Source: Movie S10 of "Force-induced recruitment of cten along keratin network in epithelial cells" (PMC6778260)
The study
The authors pull on living epithelial cells with a micrometre-sized glass needle and film how tensin-family proteins, which are known from focal adhesions, behave under mechanical strain. The needle is placed on a neighbouring sacrificial cell and slowly moved away, so strain reaches the cells of interest through cell-cell contacts; the analysed cells are not touched by the needle.

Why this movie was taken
It belongs to the stretch-and-release experiments, in which the pull is applied and then relieved. The cells express GFP-tagged cten (tensin 4), shown in greyscale; brighter means more cten. They are probably MDCK (canine kidney epithelial) cells, the paper's main line, though the line is not named for this movie. Single panel, live spinning-disk confocal, 40x objective, 37 °C. The printed clock (minutes:seconds) runs from 00:00 to 07:20 over 89 frames, about 5 s apart. The matching figure labels 0 to 2.5 min as stretch and 4 and 7 min as relaxed. Scale bar probably 10 µm, as in that figure. The needle is not labelled in the frames.

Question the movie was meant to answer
Does the distribution or brightness of cten in the cell change during stretch and after release, and if so where and how quickly?

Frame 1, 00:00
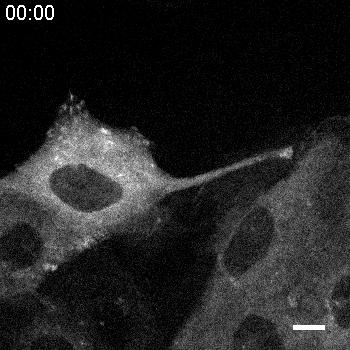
These epithelial cells sit at the free margin of a colony, joined by cadherin-based junctions: adherens junctions couple their actomyosin, and desmosomes couple their keratin filaments. A pull on one cell therefore loads its neighbours. Cten normally works at focal adhesions, where its SH2 and PTB domains help it associate with integrin complexes. Unlike the larger tensins, it lacks the N-terminal actin-binding region (PMC12383349), so strained actin is not its obvious target; other work reports that force instead draws cten onto keratin filaments (PMC10305691). The experiment asks whether strain arriving through cell-cell contacts draws cten out of its soluble pool onto load-bearing structures, and whether release reverses this.

At the start, most cten appears to be soluble: it fills the cytoplasm evenly, is lower in the nuclei, and marks no obvious fibres. Expression differs between cells. The brightest cell has small cten-rich spots at its protruding tip and along its lower border, possibly adhesions or membrane folds. It also extends a slender process along the free margin toward its dimmer neighbour, with cten enriched in a patch at the end, perhaps at an adhesion or contact. The dark area between them is probably occupied by a cell expressing little cten. The process looks taut, but one frame cannot show whether the needle is already pulling.

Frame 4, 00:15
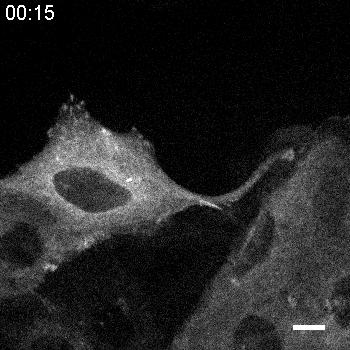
The pull is now reaching the brightest cell through its neighbour. Its cell body and nucleus lengthen slightly toward the colony interior, while the spots at the protruding tip and lower border barely move, so those sites are probably anchored to the substrate. The slender process keeps its far end in place but bows inward from its base, which suggests that the dim cell beside it is attached laterally and drags on it. The dimmer neighbour across the gap is also deformed: its near edge shifts and its nucleus narrows.

By 00:15 a thin cten-rich streak has appeared at the base of the process, pointing along the local pull, and a fainter line lies along the neighbour's strained edge and nucleus. The streak was not evident five seconds earlier. Such speed would fit soluble cten binding a loaded filament bundle, probably keratin, since new synthesis would be far too slow. However, a membrane fold or cytoplasm squeezed into the drawn-out corner could look the same. Most cten remains diffuse.

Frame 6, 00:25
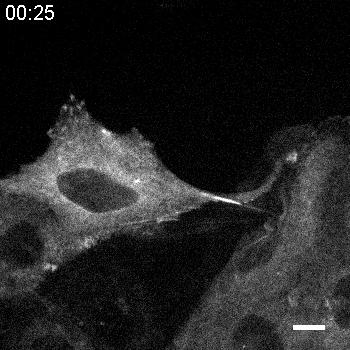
Cten keeps building up along the line of tension as the pull continues. In the brightest cell, the streak at the base of the process roughly doubles in length within ten seconds, to about 14 µm if the bar is 10 µm, and becomes much brighter than the cytoplasm around it. It runs straight while the process curves away to its anchored end, so it probably marks the path carrying the load. A fainter strand continues from it toward the neighbour, perhaps a stretched cell-cell attachment.

By 00:25 a second fine line appears along this cell's lower border, also roughly along the pull. Simple squeezing of cytoplasm now seems less likely, and cten binding to strained filament bundles more so. Keratin is the better candidate, since desmosomes hand load from one cell's keratin to the next, but no filament is labelled here and folds or a focus shift could contribute. The nucleus moves further toward the pull while the tip spots stay anchored. The neighbour's nucleus and its faint line swing round, showing that strain there is changing direction.

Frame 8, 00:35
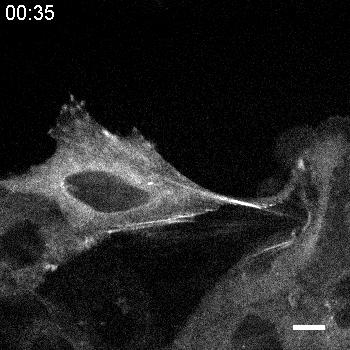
Cten recruitment is now spreading from one streak to a set of load-aligned fibres in both cells. Along the brightest cell's lower border, the fine line brightens and lengthens within ten seconds to about 30 µm (if the bar is 10 µm), and splits into closely parallel strands. The streak at the base of the process also extends backward as thinner lines into the cell body, and faint fibres appear below the free edge. In the neighbour, cten sharpens into a line beside the flattening nucleus, and another traces its curved, strained edge.

Straight, multiple fibres in two cells fit cten binding filament bundles under tension better than folding does, although stretch could also bring existing fibres together or into focus. The filaments are unlabelled here, but in double-labelled stretched cells of the same study cten lines up on keratin 18 bundles, so keratin is the likely scaffold. Cytoplasmic cten remains plentiful, so the pool is far from exhausted.

The tip spots still hold, but the process's far end, which earlier seemed anchored, shifts about 3 µm, mostly after 00:30. It is therefore probably attached to the moving neighbour, or its adhesion is slipping.

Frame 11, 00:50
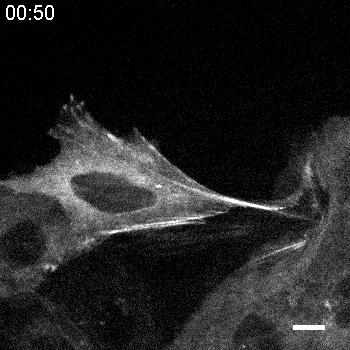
The load path now appears to run through the whole brightest cell, from the pulled side back to its substrate anchors. Between 00:35 and 00:50 the nucleus moves another 2 µm or so toward the pull while the protruding tip and lower-border spots stay put, so the tissue between them is being stretched. Here cten sharpens into fine lines below the free edge, and the tip spots draw out into short streaks pointing back into the cell, as expected if substrate attachments and filament bundles, probably keratin, were carrying the load together.

The older bundles keep gaining cten: the streak at the process base thickens and reaches further along the process, the lower-border strands strengthen, and the strand toward the neighbour becomes clearer. The process's far end shifts steadily, by nearly 3 µm, while the neighbour's cten line moves about 4 µm; this favours attachment to moving tissue over sudden slippage. Faint parallel fibres in the dark gap support a weakly expressing cell there, itself probably loaded. Diffuse cten remains abundant.

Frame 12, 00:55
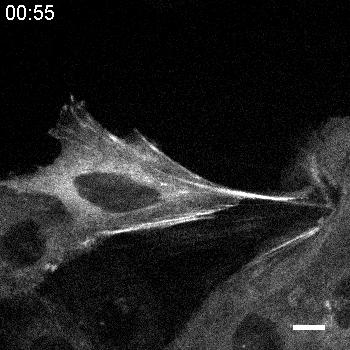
The pull steps up sharply here and swings toward the free margin. Within five seconds the neighbour's cten-rich line moves about 6 µm, more than it did over the previous fifteen. Displacement fades with distance: the near ends of the brightest cell's lower-border strands move about 4 µm and its nucleus only 1-2 µm, while the tip and lower-border spots hold. The cell is therefore still stretching between its junctional attachment and its substrate anchors.

Cten keeps pace with the strain. The neighbour's line extends from about 15 to 24 µm, and fainter parallel fibres sharpen beside it. The process-base streak and lower-border strands stay bright as they lengthen. Stretch alone should thin a fixed amount of cten along each fibre, so more is probably binding, though fibres rotating into focus could add to this.

The process's far end moves only 1-2 µm, less than the strand beside it. It is probably not simply carried by the neighbour, as I suggested earlier, but partly held elsewhere.

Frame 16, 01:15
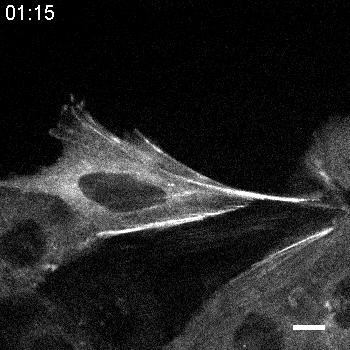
The pull settles into a slower, steady drag, and cten keeps accumulating along the load path. The near end of the neighbour's cten-rich line moves about 4-5 µm in 20 s, roughly 1 µm per frame, without another jump. The line brightens and grows by about 10 µm, extending back along the strained edge with finer parallel fibres. It therefore lengthens well beyond what displacement of its leading end explains, which favours cten loading onto further stretches of filament bundle, probably keratin.

In the brightest cell, the parallel lower-border strands have become one thicker band of nearly 50 µm. Tension may be drawing neighbouring bundles together, so merging could add to recruitment in brightening it. The nucleus advances almost 2 µm while the tip spots hold, and fine fibres now run continuously back from them.

The curved outer stretch of the process flattens toward the line of the streak. Its far-end patch moves separately, by about 3-4 µm, and stretches into a short streak of its own aimed at the pulled region, so that contact is now loaded as well. Most gap fibres remain faint.

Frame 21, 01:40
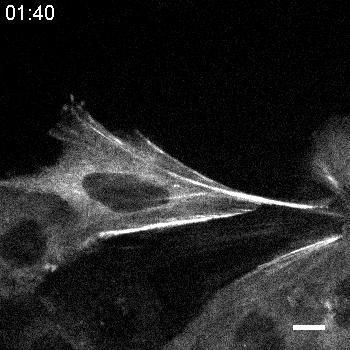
The pull continues but slows, and cten recruitment shifts from lengthening bundles to consolidating those already loaded. The near end of the neighbour's cten-rich line moves about 3.5 µm in 25 s (again taking the bar as 10 µm), with no jump, and turns shallower. Its bright part does not lengthen much further: it thickens toward the pulled end, while its rear remains split into fainter strands. Load there is probably concentrated near the junction and shared out among finer bundles behind it.

In the brightest cell, the lower-border band's pulled end moves nearly 3 µm but its rear end only about 1 µm, and the tip spots hold, so stretching continues. The band's brightness levels off, but parts of it are now at the top of the display range, so further binding there could be hidden. A line passing beside the nucleus to the process base becomes clearer, suggesting that internal fibres are joining the load path.

Cten lines in these two cells, and the sharpening streak at the process's far-end contact, converge on one region, probably where the pulled cell is attached. Cytoplasmic cten is still plentiful.

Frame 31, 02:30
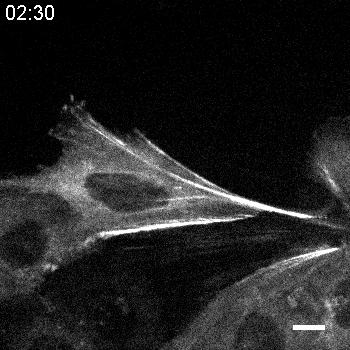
The tissue is held near peak strain while the load turns toward the colony interior, and cten stays on the loaded bundles. Movement is slow until about 02:20. Within the next 10 s, the converging ends in the brightest cell and its neighbour shift inward by another 1-1.5 µm or so, for totals of about 3 and 4 µm. The neighbour's end also slips back slightly and its edge bows, so that cell may be unloading a little, or the needle may simply be turning.

In the brightest cell, the tip spots and rear of the lower-border band hold. Cten now forms a nearly continuous line from the protruding tip to the process-base streak, bridging a dimmer stretch seen at 01:40, so probably one bundle links substrate anchors to the pulled junction. In the neighbour, cten concentrates near the junction and fans out behind. The brightest cell's cytoplasm is clearly dimmer, by more than a third between nucleus and tip since the start, while an unstretched cell keeps its level. That rules out photobleaching as the main cause; the nucleus dims too, so thinning of the stretched cell probably adds to any depletion by recruitment. No loss of cten from fibres is visible yet.

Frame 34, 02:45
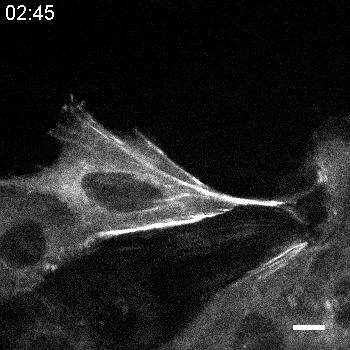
The pull is being relieved: the cells recoil elastically, and the neighbour's line starts losing cten as they do. The pulled ends in the brightest cell and its neighbour slip back about 2-4 µm by 02:35, pause, then jump another 6-7 µm after 02:40. This supports the unloading I suspected at 02:30. The brightest cell's lower-border band shortens from about 50 to 43 µm, and its nucleus retreats about 1 µm, while the tip spots hold, so stored strain is returning toward the substrate anchors.

Cten stays bright on this cell's main bundles, which remain mostly straight, so they probably keep some tension. Shortening also concentrates bound cten, and these bundles are near the top of the display range, so early dissociation could be hidden. In the neighbour, which is less saturated, fibre-bound cten falls by roughly a quarter, mostly by 02:35. Shortening alone should brighten the line, so cten is probably already leaving, although focus may contribute.

The streak at the process's far-end contact collapses back into a patch. The dark gap beside it, squeezed narrow at peak strain, reopens, with the process spanning one side and the finer strand pointing toward the neighbour on the other.

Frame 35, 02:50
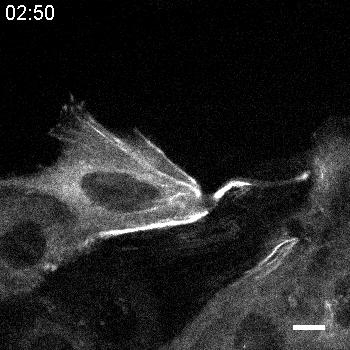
Tension now drops faster than cten can leave, so the bundles go slack while still loaded with much of it. Within five seconds the pulled end of the brightest cell's lower-border band recoils about 7 µm and the band shortens from about 43 to 36 µm, while the tip spots hold. The process, straight near its base at 02:45, kinks into an arch, as expected if the bundles shorten by buckling more than by contracting; keratin bundles likewise turn wavy after a large stretch is released (PMC2390850). The neighbour's line recoils about 3 µm and its strands bow apart, and the faint gap fibres turn wavy. Any tension that kept these bundles straight has therefore largely gone.

The fine strand that ran from the streak toward the neighbour can no longer be followed there. A short spur hangs from the arch instead, so this attachment has probably let go or sprung back, though it may have left the focal plane.

Cten on the arched segment and lower-border band stays bright, although compaction could mask some loss, while the neighbour's line drops by another fifth. The internal line toward the tip looks thinner and dimmer, perhaps early dissociation. A dim break separates the process from the cell body; it could be a snapped bundle or a buckled stretch out of focus.

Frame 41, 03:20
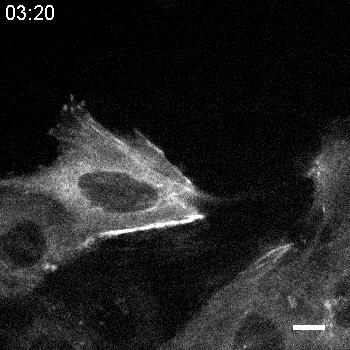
The slack bundles straighten again, while cten leaves the finer ones. Between 02:55 and 03:05 the kinked process settles into a smooth curve, the neighbour's bowed strands close up and the wavy gap fibres straighten. The neighbour's pulled end recoils another 2-3 µm over the whole interval. The arched process had only about 2 µm of slack in the image plane, so modest shortening would straighten it; contraction by the cells' actomyosin is one possible cause, but a small needle movement or a tilt out of the focal plane could do the same.

The neighbour's fibre-bound cten falls to about a third of its peak by 03:20, and the brightest cell's internal lines dim too. Its lower-border band stays bright, though parts are still at the display ceiling. Cten therefore dissociates unevenly, perhaps because thick bundles keep tension or hold more cten.

The process has not lost its cten or snapped: it fades at 03:00, returns bright and continuous at 03:05-03:15, then fades again at 03:20, which is a focus change. The break seen at 02:50 was therefore probably also out of focus, since it had closed by 02:55.

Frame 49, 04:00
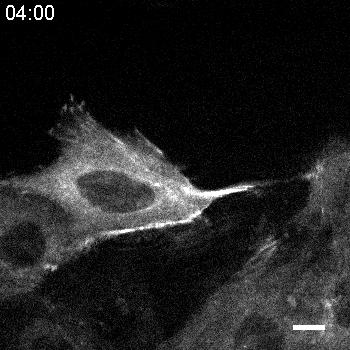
With the pull relieved, cten leaves the released fibres at different rates, all slower than the elastic recoil. The neighbour's strands lose another third or so of their cten, reach about a fifth of their peak by 03:40 and then level off, while their end creeps back 4-5 µm without a jump. The brightest cell's lower-border band, which had held its cten at 03:20, gradually thins and dims: the excess over cytoplasm in its middle drops by nearly a third, and its internal lines fade further. Shortening should concentrate bound cten, and an unstretched cell keeps its brightness, so dissociation is the better explanation.

The process returns to focus by 03:25 and is fairly straight at 04:00, with a thin thread reaching its far-end contact patch. It dims only briefly, around 03:35. Its base still looks fully bright, but that part is at the display ceiling; its outer stretch is already losing some cten. It may keep tension between its two attachments, which would help it hold cten, but a dense bundle would also look bright for longer.

The tip spots remain fixed, so the substrate anchors appear to outlast the fibre-bound cten.

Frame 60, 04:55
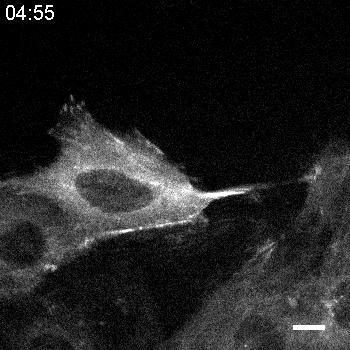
Recoil is nearly over, and cten keeps leaving bundles that hardly change length, so its loss can now be separated from the mechanics. The brightest cell's lower-border band stays straight and moves less than about 1 µm, yet it thins and dims until it looks beaded. The loss is greatest toward the formerly pulled end. The short bright segment turning up from that end fades mostly between 04:10 and 04:30, while a small bulge forms beside it, perhaps a ruffle on a slack edge. The neighbour's strands, in contrast, hold a steady low level with their end almost still: they unloaded early and have stopped losing cten.

The process also loses cten, from its outer end inward: that stretch dims by about a fifth and the bright part retreats toward the base. The tip spots stay sharp and an unstretched cell keeps its level, so bleaching or defocus across the field is unlikely to explain the fading. Cten is probably dissociating back into the soluble pool as load stays low; whether the underlying filaments, probably keratin, persist cannot be seen here. The process's later loss fits residual tension, though a denser bundle could also retain cten longer.

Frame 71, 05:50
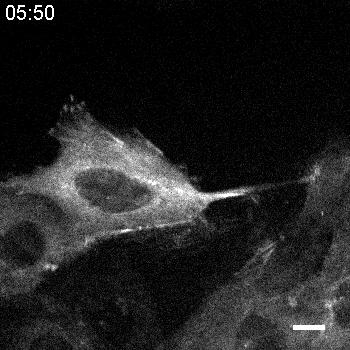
Cten loss has slowed and become patchy, although the cells have almost stopped moving. The brightest cell's nucleus, tip spots and lower-border band shift by less than about 1 µm. Along the band, cten fades most toward the formerly pulled end, while a short segment of about 4-5 µm and one bead beside it stay bright in the same places throughout. Those fixed sites probably keep some local tension or are membrane attachments that hold cten more tightly; a bundle simply shrinking along its length would have drawn them closer together.

The process also keeps dimming slowly in its outer stretch while holding a straight course, so some tension may remain in it even as it loses cten. The neighbour's remaining strands do not shorten further; faint ones reach back slightly, although focus could explain this.

Small ruffles or spikes form beside the process base and at the band's slack end, perhaps because the relaxed edge can protrude. Short streaks below the free edge persist, probably cten at adhesions.

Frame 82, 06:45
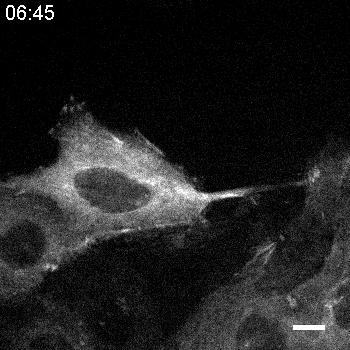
Cten is now approaching a low, nearly steady level on the released fibres, with the last exchange happening in cells that are close to mechanical rest: the nucleus, tip spots and lower-border band move by less than about 1 µm. The short segment and bead on the lower-border band dim but stay recognisable in the same places, while the rest of the band is a faint, finely broken line and its formerly pulled third has no excess over the cytoplasm. That persistence fits sites that hold cten more tightly or keep some local tension.

The process keeps its straight course and its thread to the far-end contact patch, but continues to lose cten: its outer stretch dims by about a sixth and its base begins to dim too. The neighbour's two short strands persist near its formerly pulled end at an unchanged level, so release has not cleared cten completely; some residual contractile load or slower unbinding may hold it there. The streaks below the free edge remain, which fits cten at adhesions. The cytoplasmic pool shows little gain over this interval, as expected if the amount still being released is small compared with it.

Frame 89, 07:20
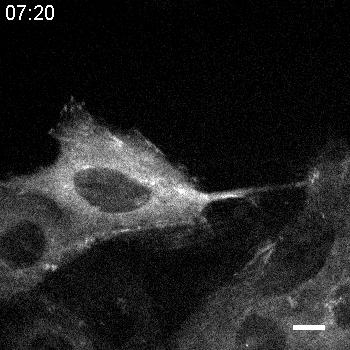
The cells are now near a resting state, with cten leaving the last of the released fibres very slowly. The brightest cell's nucleus, tip spots and lower-border band stay within about 1 µm. The band's short segment and bead are faint but still recognisable along a thin, broken line. The neighbour's two strands persist almost unchanged, so cten is not fully cleared; the remainder may reflect contractility the cells generate themselves.

The process stays straight. Its base dims a little more and its outer stretch is now close to the brightness it had before the pull, so that part has lost nearly all the cten it gained. Its thread to the far-end contact looks more continuous, perhaps only a focus change. A faint haze spreads below the band's slack end, possibly a thin protrusion.

Overall, cten joined strained fibres within seconds and left after release, within about a minute in the neighbour and over several minutes in the brightest cell, while tip and free-edge spots persisted. This fits reversible, tension-dependent binding to filament bundles, probably keratin (PMC10305691), distinct from cten at adhesions.

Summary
Cell-cell junctions let a pull on one epithelial cell load its neighbours, here passing strain through to their substrate anchors. At 00:00, cten was mostly diffuse in the cytoplasm, with spots at probable adhesions. A cten streak appeared along the pull by 00:15, and by 00:50 several straight fibres had joined the load path in the brightest cell and its neighbour. By 02:30 cten was concentrated on thick bundles converging toward the probable pulled junction, while the tip spots held. Cells recoiled from about 02:35. By 02:50 some bundles had buckled while still rich in cten and a fine strand to the neighbour had probably let go; between 02:55 and 03:05 the bundles straightened again. The neighbour's line lost cten from the first recoil and levelled off by 03:40, while the brightest cell's band and process faded over minutes, with remnants at 07:20. This fits soluble cten binding reversibly to stressed filament bundles. The filaments are unlabelled here, but keratin is the likely scaffold: reviews report force-driven cten accumulation on keratin (PMC10305691, PMC12383349). Companion movies show cten on keratin 18 fibres, largely apart from zyxin, and still forming fibres in a cell marked CD, presumably cytochalasin D.

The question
Yes: cten's distribution changes during both stretch and release. It gathers on load-aligned fibres within about 15 s, clearly by 00:50 and most strongly by 02:30, mainly along the lower border, the process base and the neighbour's strained edge. After release the neighbour's fibre-bound cten halves in about 20-25 s and reaches a low plateau near 65 s; the lower-border band halves in roughly 100 s, and the outer process takes about as long. Loss is incomplete. Meanwhile the brightest cell's cytoplasm dims by more than a third during stretch and largely recovers, while an unstretched cell stays level, so bleaching is not the cause. The movie answers where and how quickly, but only partly shows why: the brightest bundles reach the display ceiling, compaction, cell thinning and focus affect brightness, local tension was not measured, and one optical plane cannot give total cten per cell.

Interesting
First, cten leaves at different rates: within about a minute in the neighbour, over minutes in the brightest cell's band and process, although all had recoiled. Residual tension, bundle thickness or more bound cten could explain this. The difference is fairly certain, though display saturation exaggerates how long the brightest parts hold out; the cause is not known. FRAP on taut and slack bundles, or laser cutting the process, could separate these.

Second, slack bundles straighten within about 10 s. Actomyosin elsewhere in the cell could be taking up the slack and so prolonging cten binding. I am moderately sure of the straightening and unsure of the cause, because only about 2 µm of slack is involved and the needle or focal plane may have moved. Acute myosin inhibition with tracked needle position would test it.

Third, the brightest cell does not return to its starting shape: its nucleus moves about 12 µm toward the pull, and at 07:20 still lies about 8 µm away from its start (if the bar is 10 µm), creeping back only slowly. The displacement is clear. It could mean lasting cytoskeletal remodelling or incomplete needle return. Longer filming with the needle fully detached, varying how long the stretch is held, would distinguish them.

